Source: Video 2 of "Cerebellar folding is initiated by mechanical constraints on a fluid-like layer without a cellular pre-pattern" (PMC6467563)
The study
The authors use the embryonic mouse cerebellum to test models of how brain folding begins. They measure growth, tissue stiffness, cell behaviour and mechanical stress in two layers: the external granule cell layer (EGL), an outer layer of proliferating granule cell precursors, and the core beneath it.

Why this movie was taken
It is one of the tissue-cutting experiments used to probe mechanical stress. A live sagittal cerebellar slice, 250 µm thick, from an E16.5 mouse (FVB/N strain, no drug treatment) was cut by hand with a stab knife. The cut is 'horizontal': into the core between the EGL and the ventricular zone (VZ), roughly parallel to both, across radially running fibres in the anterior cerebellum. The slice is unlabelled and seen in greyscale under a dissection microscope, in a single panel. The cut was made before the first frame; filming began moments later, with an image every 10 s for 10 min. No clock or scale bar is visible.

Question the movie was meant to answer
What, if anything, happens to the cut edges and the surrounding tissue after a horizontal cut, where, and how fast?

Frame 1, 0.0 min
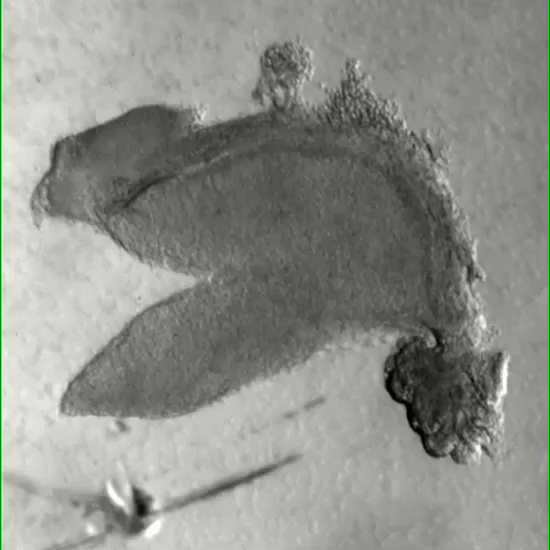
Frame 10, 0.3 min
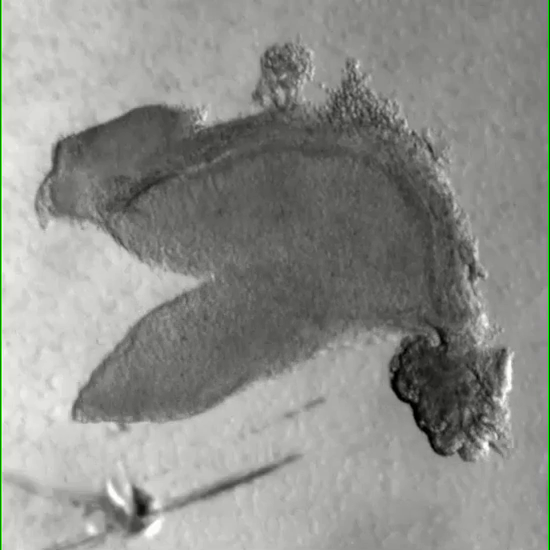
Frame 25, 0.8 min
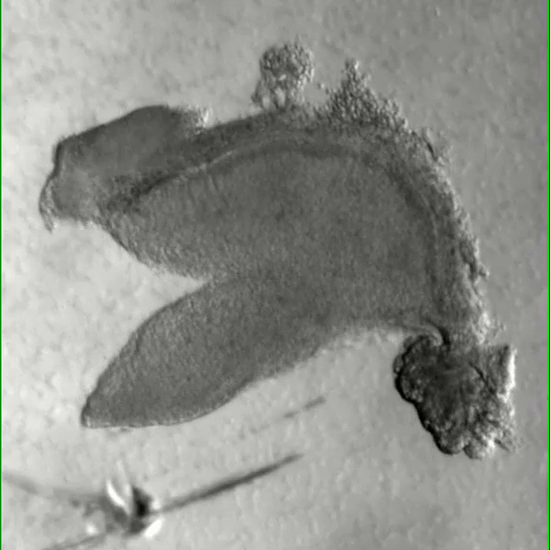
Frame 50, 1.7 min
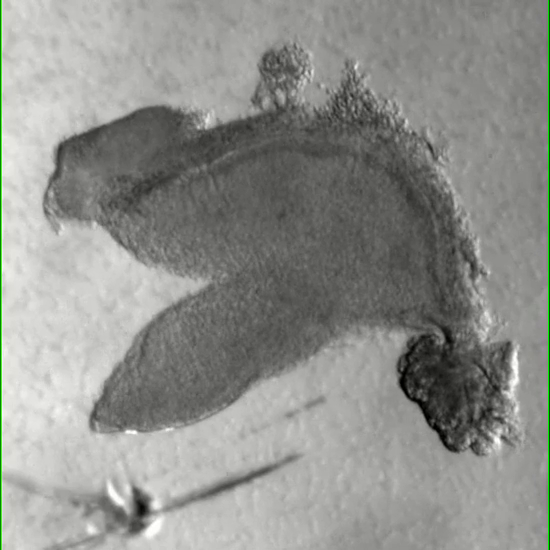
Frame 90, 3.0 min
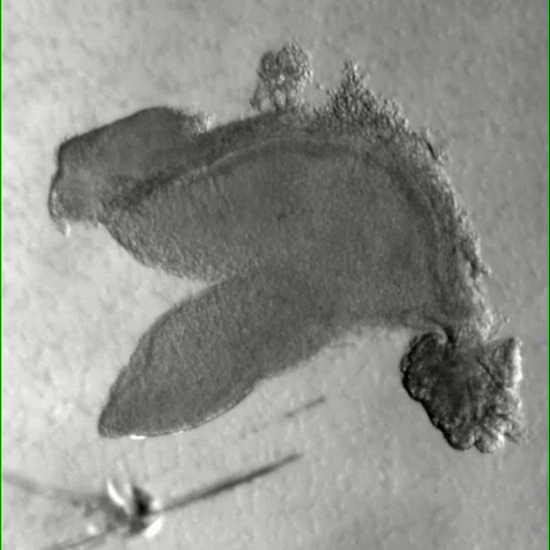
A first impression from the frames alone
The VZ-side flap curls toward the ventricle, so tangential stress mismatch could open the wound without radial tension. Frames: the flap swings about 22° at its tip, its cut face changes from nearly straight to clearly convex, and its outer half turns about twice as far as its base, while apex-to-tip length is nearly constant. Inference: severed radial fibres should recoil across the flap, whereas lengthwise curling needs the core face to lengthen relative to the ventricular face. Tangential tension along the VZ (for example from apical actomyosin), tangential compression in the core, or swelling of the cut core would each do this, and each would widen the gap. The opening angle therefore mixes radial tension with a separate bilayer-like bending stress.

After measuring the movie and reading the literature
Cut cerebellar flap curls toward the ventricle
In one cut slice of embryonic mouse cerebellum, the inner flap curled as its ventricle side shortened more than its cut side, so part of the gap's filmed widening may not come from severed radial fibres.

The tests that would settle the cause (myosin block, a fixed slice, a fully freed ventricular strip, a side view) cannot be run on this movie. What follows is one slice.

A horizontal cut leaves a thick flap with the ventricular zone below and freshly exposed core above. If the gap widened only because radial fibres had held the two sides together, the flap should recoil across its thickness or swing about its hinge. Instead it curls.

The outline shows this. Over ten minutes the cut face keeps its length (199 to 200 px) but bows more (sagitta 17 to 27 px), and turning grows from 5.5 degrees beside the hinge to 24.8 degrees at the tip. The cut face was, however, already convex when filming began. The stage did not drift.

Texture tracking (202 of 295 points) shows lengthwise change running from about +1% near the cut face to about -10% on the ventricular side, a difference of 9.9 points (95% 4.4-24.9). The sign holds at 6 of 6 time points and 3 of 3 window sizes. A synthetic rigid swing did not produce it and a synthetic bend was recovered. Flap width shows no detectable change.

Some results go the other way. The tracked rotation profile becomes flat with a higher-order fit, so the hinge-to-tip increase rests on outlines. The rise in bowing is smaller at a higher threshold. Raw strain maps are patchy. The uncut choroid plexus swings with the same two-minute time constant, so some movement may be relaxation of the whole slice. A bright lower rim hints at tilt, which would mimic shortening. Video 1, cut differently, shows only -2.3% at its ventricular surface.

The simplest reading is lengthwise tension near the ventricular surface, freed to bend the flap. Cerebral wall slices curl this way, and blocking myosin stops it (PMC5122735; PMC8343001). For the cerebellum that is analogy only.

The paper plots opening angles and infers radial tension. All its figures of the cuts were viewed: the ventricular tip moves far more than the outer edge in this slice and, by eye, in another, but the passages read do not discuss curling. That the filmed angle includes bending is fair; that no radial tension is needed is untested, since much opening preceded the first frame. This is a new place for a known behaviour.

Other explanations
1) Radial tension only (the paper's reading). For: the cut crosses radial fibres and much opening preceded filming. Against as a full account of the filmed phase: no detectable shortening across the flap (all width intervals include zero) and a lengthwise gradient. Oblique or fanned fibres could still bend a flap. 0.2 as main cause of the filmed curl; 0.6 as a contributor to total opening.
2) Swelling or stretch of the cut core face. Would give the same curvature. Against: cut-face arc unchanged (199 to 200 px), though its tracked interval allows up to +4%; swelling before frame 1 is not excluded. 0.15.
3) Out-of-plane tilt or 3D curl of a 250 um slice. For: bright rim on the lower edge by frame 58. Could create part of the apparent VZ shortening. No test possible in one view. 0.3 as a substantial contributor.
4) Whole-slice relaxation or settling unrelated to the cut. For: uncut choroid plexus moves 23-34 px, tau 2.2-2.4 min, like the flap's 1.9-2.6. Against: the upper core moves only a few px; the plexus may be carried by hinge tissue, which moves 11-14 px. 0.25 as a contributor. No uncut-slice movie exists.
5) Tracking or compression artefact. Against: synthetic swing and bend controls and independent contours. 0.07.

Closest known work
Nearest, opened: PMC5122735 (2016). Mouse E13 and ferret cerebral wall slices bend or curl towards the apical side; blebbistatin and Y-27632 block it; the apical surface is said to be under tangential tension. Same: ventricle-ward curling of a live slice. Differs: cerebrum not cerebellum, E13 not E16.5, no horizontal cut, drug-tested.
Opened: PMC8343001 (2021). Apical surface of E12 pallial slices shortens within 60 min as walls curl, less in ganglionic eminence; slicing is said to release residual stress.
Opened: PMC6467563 (source), same movie read as radial tension. It cites Xu et al. 2010 (ferret cortex cutting), which was not found or opened.
Not opened: PMC4309187 (review on VZ crowding and mechanics, seen in search).
Left as new: ventricle-ward curling of an E16.5 cerebellar flap in 1 slice, and the warning that it feeds into the opening angle. Searches for cerebellar VZ tension gave nothing relevant.

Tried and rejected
Raw local strain maps were noisy near blurred edges; replaced by robust smooth fits with bootstrap. Hinge-to-tip rotation from tracking was dropped because it changes with fit order. A multi-window run returned no output; a reduced one was run. Pre-cut Fig 4C versus frame 1 was considered, to see whether the cut face lengthened at once, but the image is too coarse and tissue edges ambiguous. Video 1 was not counted as a repeat: different cut, small effect, and an EGL cut alone could bend the slice. Videos 3 and 4 show EGL cells, not cuts, and were not opened.

